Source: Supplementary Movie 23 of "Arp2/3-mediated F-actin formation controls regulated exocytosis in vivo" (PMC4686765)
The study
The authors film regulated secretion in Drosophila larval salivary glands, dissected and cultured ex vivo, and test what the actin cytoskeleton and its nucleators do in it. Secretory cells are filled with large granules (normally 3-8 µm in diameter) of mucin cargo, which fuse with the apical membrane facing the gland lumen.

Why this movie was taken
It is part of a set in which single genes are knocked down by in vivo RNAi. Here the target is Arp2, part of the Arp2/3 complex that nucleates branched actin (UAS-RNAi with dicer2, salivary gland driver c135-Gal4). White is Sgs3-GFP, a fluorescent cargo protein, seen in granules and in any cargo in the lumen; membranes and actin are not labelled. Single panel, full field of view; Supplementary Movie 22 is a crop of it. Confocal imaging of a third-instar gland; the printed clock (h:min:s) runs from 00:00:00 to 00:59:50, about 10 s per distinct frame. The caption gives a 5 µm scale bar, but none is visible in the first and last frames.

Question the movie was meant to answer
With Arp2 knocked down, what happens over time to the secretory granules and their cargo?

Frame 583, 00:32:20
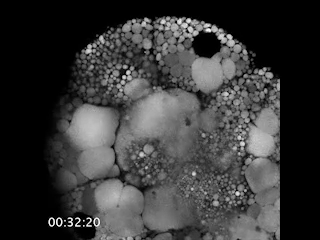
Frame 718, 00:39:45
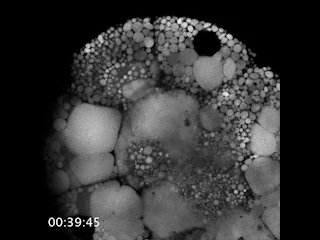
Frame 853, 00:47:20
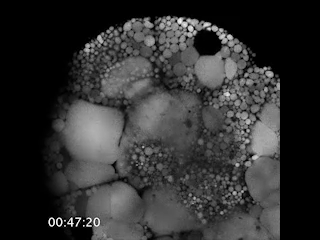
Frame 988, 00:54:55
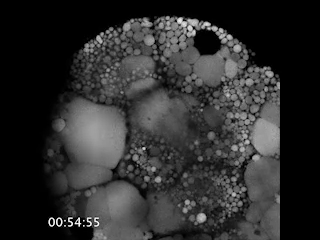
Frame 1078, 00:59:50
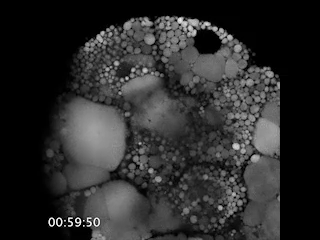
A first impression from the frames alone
Pressed compartments keep a persistent wall, unequal contents and a later curved interface. Seen: two large compartments stay apposed for about 30 min. Their brightness converges around 35-40 min and then diverges again, with the lumen-side member brighter, and the interface becomes curved late. Inference: contact alone does not cause merging, so the apposed membranes seem resistant to homotypic fusion although smaller granules elsewhere do merge. Divergence after near equality is hard to explain by one permanently open connection. The curvature may reflect a pressure or membrane-tension difference.

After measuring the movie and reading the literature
Two swollen secretory compartments touch without visibly merging
In one fly salivary gland with reduced Arp2, two overgrown secretory compartments stay pressed together for about half an hour with a visible boundary, as expected from what the authors already report for this knockdown; which one is brighter reverses, but a single focal plane cannot show why.

The decisive tests cannot be run: there is no membrane marker, z-stack, photobleaching or lumen dye. So a sealed wall, and any cause for it, remain untested. The detailed observation is one pair in one gland.

When Arp2 is depleted, salivary-gland granules that should empty and collapse swell instead. Two such bodies in the lower-left cell press together from about 26 min to the end of the hour. A dark line between them exceeds the null at 9 of 11 times: about 20 grey levels at frames 555-583, 6-9 at frames 863-1077. At frames 709 and 739 it does not, and there the boundary rests on sight. In the upper rows an earlier estimate of the late line was weaker, 1.3-3.2.

The brightness order reverses. The left body is brighter first, the two match at about 31-39 min depending on height, then the lumen-side body is brighter by roughly 9-28 levels. The null inside the right body is about 4 or less late on, but a null reaching the left body's outer edge is as large as the effect, and step size depends on placement. The left body dims more, 171 to 92 against 150 to 128. The late curve is not confirmed: the wall is more bowed early (2.2 pixels) than late (0-0.8), against 4.5 for a visibly curved edge. It rotates.

Two separate bodies is the best reading (about 80%). Unequal brightness is weak evidence for a seal, since the undivided lumen keeps bright and dim regions, and the section itself changes as granules replace lumen. Resistance to fusion and a pressure difference are not shown.

Within this movie 2 of 3 large contacts examined keep a boundary; the third loses its dark gap and is undecided. Lasting contacts occur in 3 of 3 other treated glands: Arp3 RNAi (weak measurement), WASp RNAi (a dark gap later opens) and latrunculin (by eye). The crossover was not established in any. Possible mergers in the Arp3 and WASp movies were seen but not measured. Because latrunculin glands do show compound fusion, one lasting wall does not show that fusion is blocked.

The paper already says that compound fusion was not seen after these knockdowns, and Fig. 5b and Supplementary Fig. 6a show a touching pair in this gland. A later study links Arp2/3 loss to unstable pores, a possible but untested route to unequal contents. What remains new is one brightness crossover, in one plane: a minor addition.

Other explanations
(a) Section plane or gland deformation contributes to the reversal and rotation: about 0.6. For: granules replace the lumen region, both bodies have domed rather than flat profiles. Against: the late step is sharp. (b) Real content change (L loses cargo or dilutes out of plane, R refills): about 0.4, not exclusive of (a). For: unequal dimming. Against: L does not widen steadily in plane. (c) One body with a fold, or an opening elsewhere in z or around f709-739: about 0.2. Unequal brightness does not exclude it: inside the undivided lumen bright and dim regions stay 30-40 units apart (161/131 at f111, 165/124 at f531), so slow cargo mixing could preserve a difference, although those gradients are not sharp. (d) Bleaching alone: rejected, because the sign of the difference reverses. (e) Late pressure bulge: not supported. (f) Some large bodies do merge under this knockdown: undecided. The L-to-lower-body contact loses its gap; in Arp3 RNAi several dim bodies at f151-251 appear as one by f351; in WASp RNAi a two-lobed body rounds up at f121-251. These were seen, not measured, and may be out-of-plane motion.

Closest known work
Nearest: PMC4686765 (source, opened): same claim for the knockdown as a whole, enlarged uncollapsed granules without compound fusion, with a touching pair in Fig. 5b; it does not follow a pair for 30 min or compare brightness. What is left as new: one brightness crossover in one pair. Nearest other paper: PMC10501449 (opened at passages): Arp3 knockdown or CK666 gives unstable pores with more kiss-and-run and full collapse; compound exocytosis is rare in wild type and seen in several BAR-domain knockdowns; no touching-pair brightness in the passages read. PMC10038153 (opened, word search for compound, homotypic, enlarged: no match). PMC9813115 (abstract opening only): granules normally grow by homotypic fusion during maturation.

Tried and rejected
Late curvature: rejected, with a curved-edge positive control. Opening of L into the body below: dark gap at the centre falls 24.5 to 2.7 between f401 and f421 and the transition becomes 10-12 px wide, but that body was already bright beside L before the gap was lost and did not brighten afterwards; oblique overlap fits equally, so undecided. Neighbour-pair tracker followed the wrong edge before f739; later values only: 145/113 at f739, 109/96 at f1077. First gradient-only wall path was noisy before f801. The first reader's statement that smaller granules elsewhere merge was not tested. No sizes in micrometres, as scale was not calibrated.

